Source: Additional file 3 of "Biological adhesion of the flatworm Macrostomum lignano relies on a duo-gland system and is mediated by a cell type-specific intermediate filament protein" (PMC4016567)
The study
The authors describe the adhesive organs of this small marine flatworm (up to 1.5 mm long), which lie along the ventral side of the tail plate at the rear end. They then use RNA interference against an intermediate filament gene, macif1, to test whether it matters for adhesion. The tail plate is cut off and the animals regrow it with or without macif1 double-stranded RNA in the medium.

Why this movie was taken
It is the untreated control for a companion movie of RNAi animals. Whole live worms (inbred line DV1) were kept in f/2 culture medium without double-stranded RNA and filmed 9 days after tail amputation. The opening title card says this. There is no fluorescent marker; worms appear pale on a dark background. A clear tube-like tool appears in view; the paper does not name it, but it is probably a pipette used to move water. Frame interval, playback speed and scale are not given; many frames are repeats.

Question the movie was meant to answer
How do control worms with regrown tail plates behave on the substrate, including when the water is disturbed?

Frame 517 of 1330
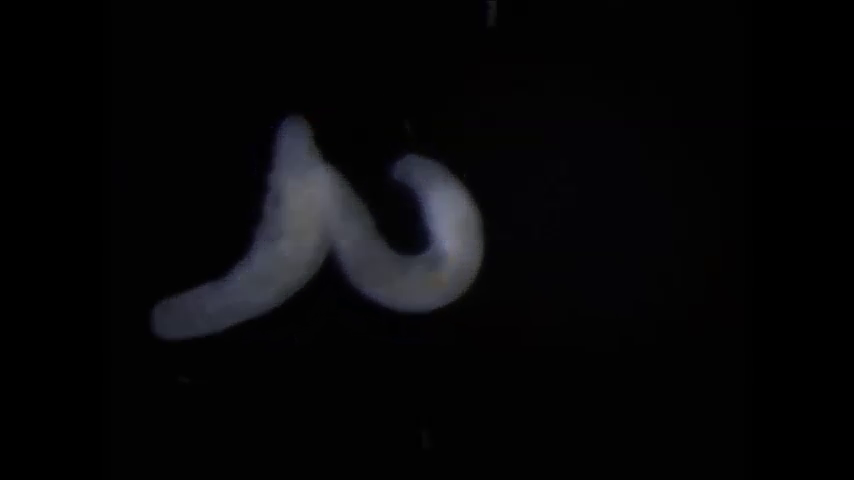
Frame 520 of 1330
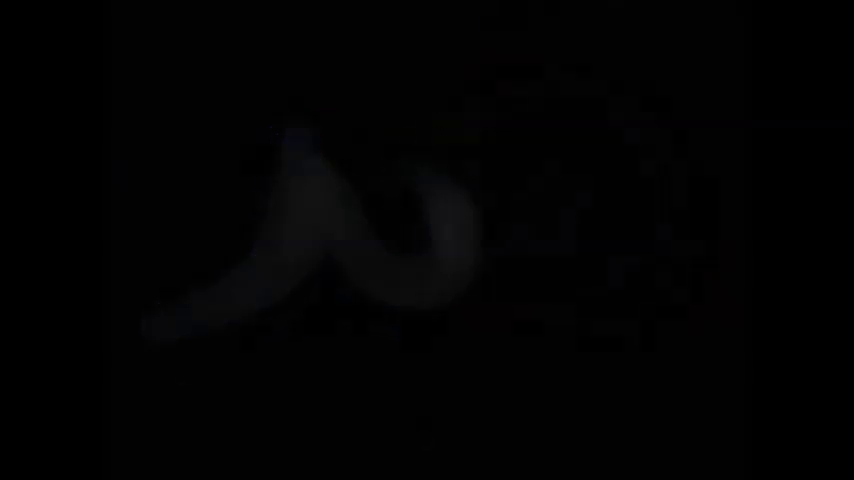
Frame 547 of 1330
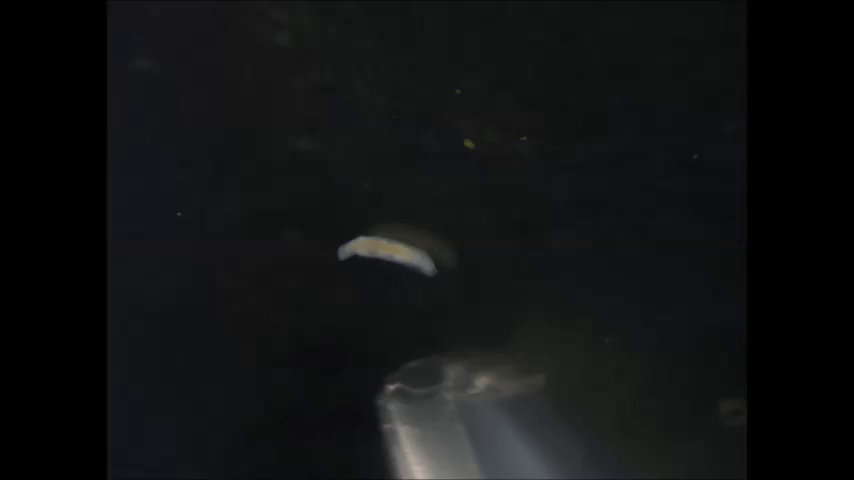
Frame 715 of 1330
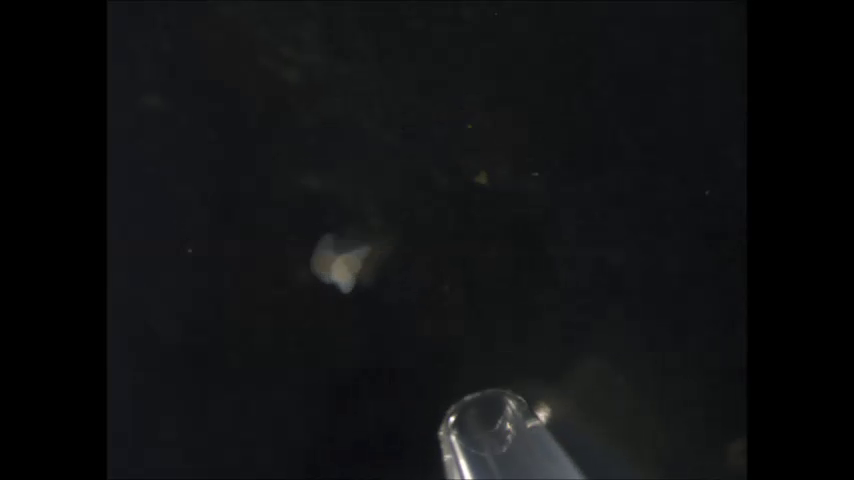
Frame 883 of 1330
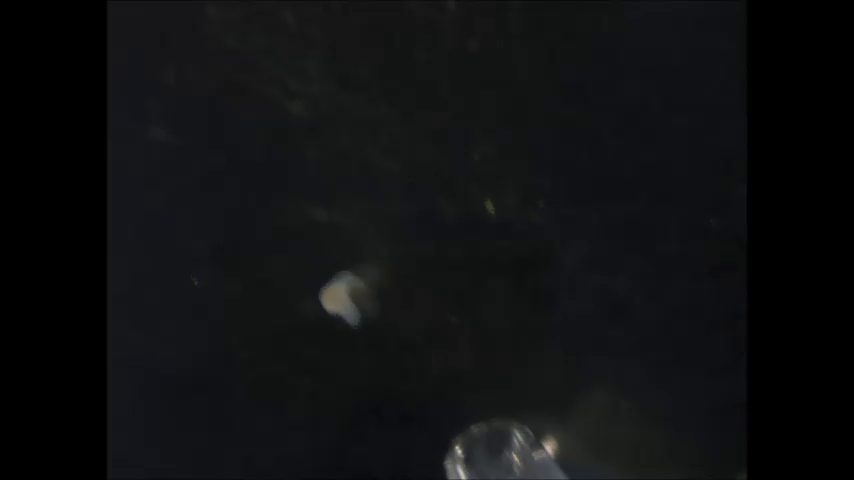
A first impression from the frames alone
Push first, shortening afterwards. Seen: the body is thrown away from the tube and only afterwards appears plump and short (clearest around 651, 839 and 915), before bending slowly again. When the tube merely re-entered view around 1084, the worm stayed long and arched. Inference: whole-body contraction may be a mechanosensory response to flow that reduces drag on the glued tail, so holding on would combine glue with behaviour.

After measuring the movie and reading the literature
Tail-held flatworm bunches up after being thrown
In one flatworm held by its tail, 5 of 7 sudden throws of the body near a tube were followed by clear widening and 4 of 7 by a body shorter than before the throw, but worms with no tube in view bunch up as strongly, so a response to water flow is not shown.

First, what could not be tested: flow is not visible, there is no muscle-relaxed worm, side view or still tube, and drag was not measured. What follows concerns one worm thrown sideways near a tube that probably moves water.

The shortening is real, at least in part. Before the tube acts the worm is about 110 pixels long and 20 wide; plump frames are about 50-60 long and 28-32 wide. Tilting would shorten a worm without widening it. Width rises as length falls, and in four plump frames (826, 838, 919, 961) the shadow offset matches that of the flat worm. In others, including 574, 649 and 781, the offset is larger, so tilt may add.

The order is partly right. Seven throws were found. After 5 of 7 the body widened more than in any of 12 control windows; the shift test gives p = 0.035, post hoc. After 4 of 7 it was shorter than before the throw, and about halved in 2 of 7; in the other three it was already short, so stretch and recoil could suffice. Six of seven show a longer body at the throw than later. The first cannot be ordered because its frames are blended. The worm bunched again at the second tube placement, at 1111 and 1138, but not clearly after a throw near 1183, and once it shortened with no throw, at 865.

The proposed role in holding on is not supported. With no tube in view, another worm contracted as strongly three times, for example from 309 to 209 pixels between 346 and 358. Two neighbours contracted together, so an unseen knock is possible. In the RNAi movie an unattached worm was plump in 2 of 3 appearances from or near the tube and long in the third. Bunching therefore does not need a glued tail.

My best reading, at 0.65, is a general muscular contraction on disturbance, on top of passive throwing. Chance timing and elastic recoil remain open, at 0.15 each.

The searched text of the source paper does not describe this, and Figure 6 plots only attachments per minute. Its other figures and Additional file 5 were not opened. The nearest paper opened reports that planarians shorten to vibration and water currents through identified sensory neurons; a flatworm in a slow-flow tunnel merely paused. In M. lignano a muscle relaxant left attachment and release unchanged. A limited search found no account of such shortening in Macrostomum. What is left as new is small: a suggestive case in one worm. Timed pulses on glued, unglued and relaxed worms would decide it.

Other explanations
1. Tilt or curl towards the lens: unlikely as the main cause at 826, 838, 919 and 961 (shadow offset unchanged, width up); larger offsets mean it may add at 574, 649, 655 and 781, and 661-700 are curled or end-on. Probability as main cause 0.05. 
2. Stretch by the jet and elastic recoil: fits the lengths in 3 of 7 throws (721, 766, 907), where the worm was already short; does not fit the other 4 unless its relaxed length is the short one, which is unknown without relaxed worms. Widening at 766 (+7.8) goes slightly against it. Probability as sole cause 0.15. 
3. Spontaneous contraction coinciding with throws: seen at 862-865 and in the scene without a tube; the only test against it is weak (p = 0.035, one worm, 7 throws). Two neighbours contracted together near 319-325 and 346-352, so an unseen knock may have set off those too. Probability as sole cause 0.15. 
4. Frame blending: explains the apparent order in the first throw (568/571), not 631-649.

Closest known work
PMC12626421 (passages opened), nearest: planarians (Schmidtea mediterranea) shorten their bodies to vibration and to water currents across the back, needing pou4-2. Same: flatworm, whole-body shortening, disturbance. Differs: planarian, no held tail, controlled stimulus and known neurons. Left as new: only a suggestion of the same kind of shortening in one tail-held M. lignano. 
PMC6410801 (passages opened): a muscle relaxant inhibited contraction in M. lignano but not attachment or release; no shortening under flow in the passages read. 
PMC11177882 (passages opened): an unidentified flatworm briefly halted at the onset of slow flow, then moved on; no contraction reported, which does not favour a general response. 
PMC4890501 and PMC7053086 (passages opened): nothing matching in the passages returned. 
PMC6745481 and PMC9229212 (found, not opened).

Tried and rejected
First throw rejected as evidence of order because the frames are blends. Area rejected as a measure because bending and threshold change it. The tube-only control at 1084 rejected as a clean negative: the worm is already shorter at 1090 and plump at 1111. The 958 jump in a check is a tracking error (camera shift 54 px), not a throw. Segmentation gave zeros at 1183, 1189 and from 1240 on, so no lengths are claimed there. Throw detection in a check ended before the second tube placement. Latency in seconds not estimated. Earlier wording that every throw halves the worm was dropped: length halved in 2 of 7. Shadow evidence at 649 and 781 was dropped because the offset there is larger than in the flat worm.

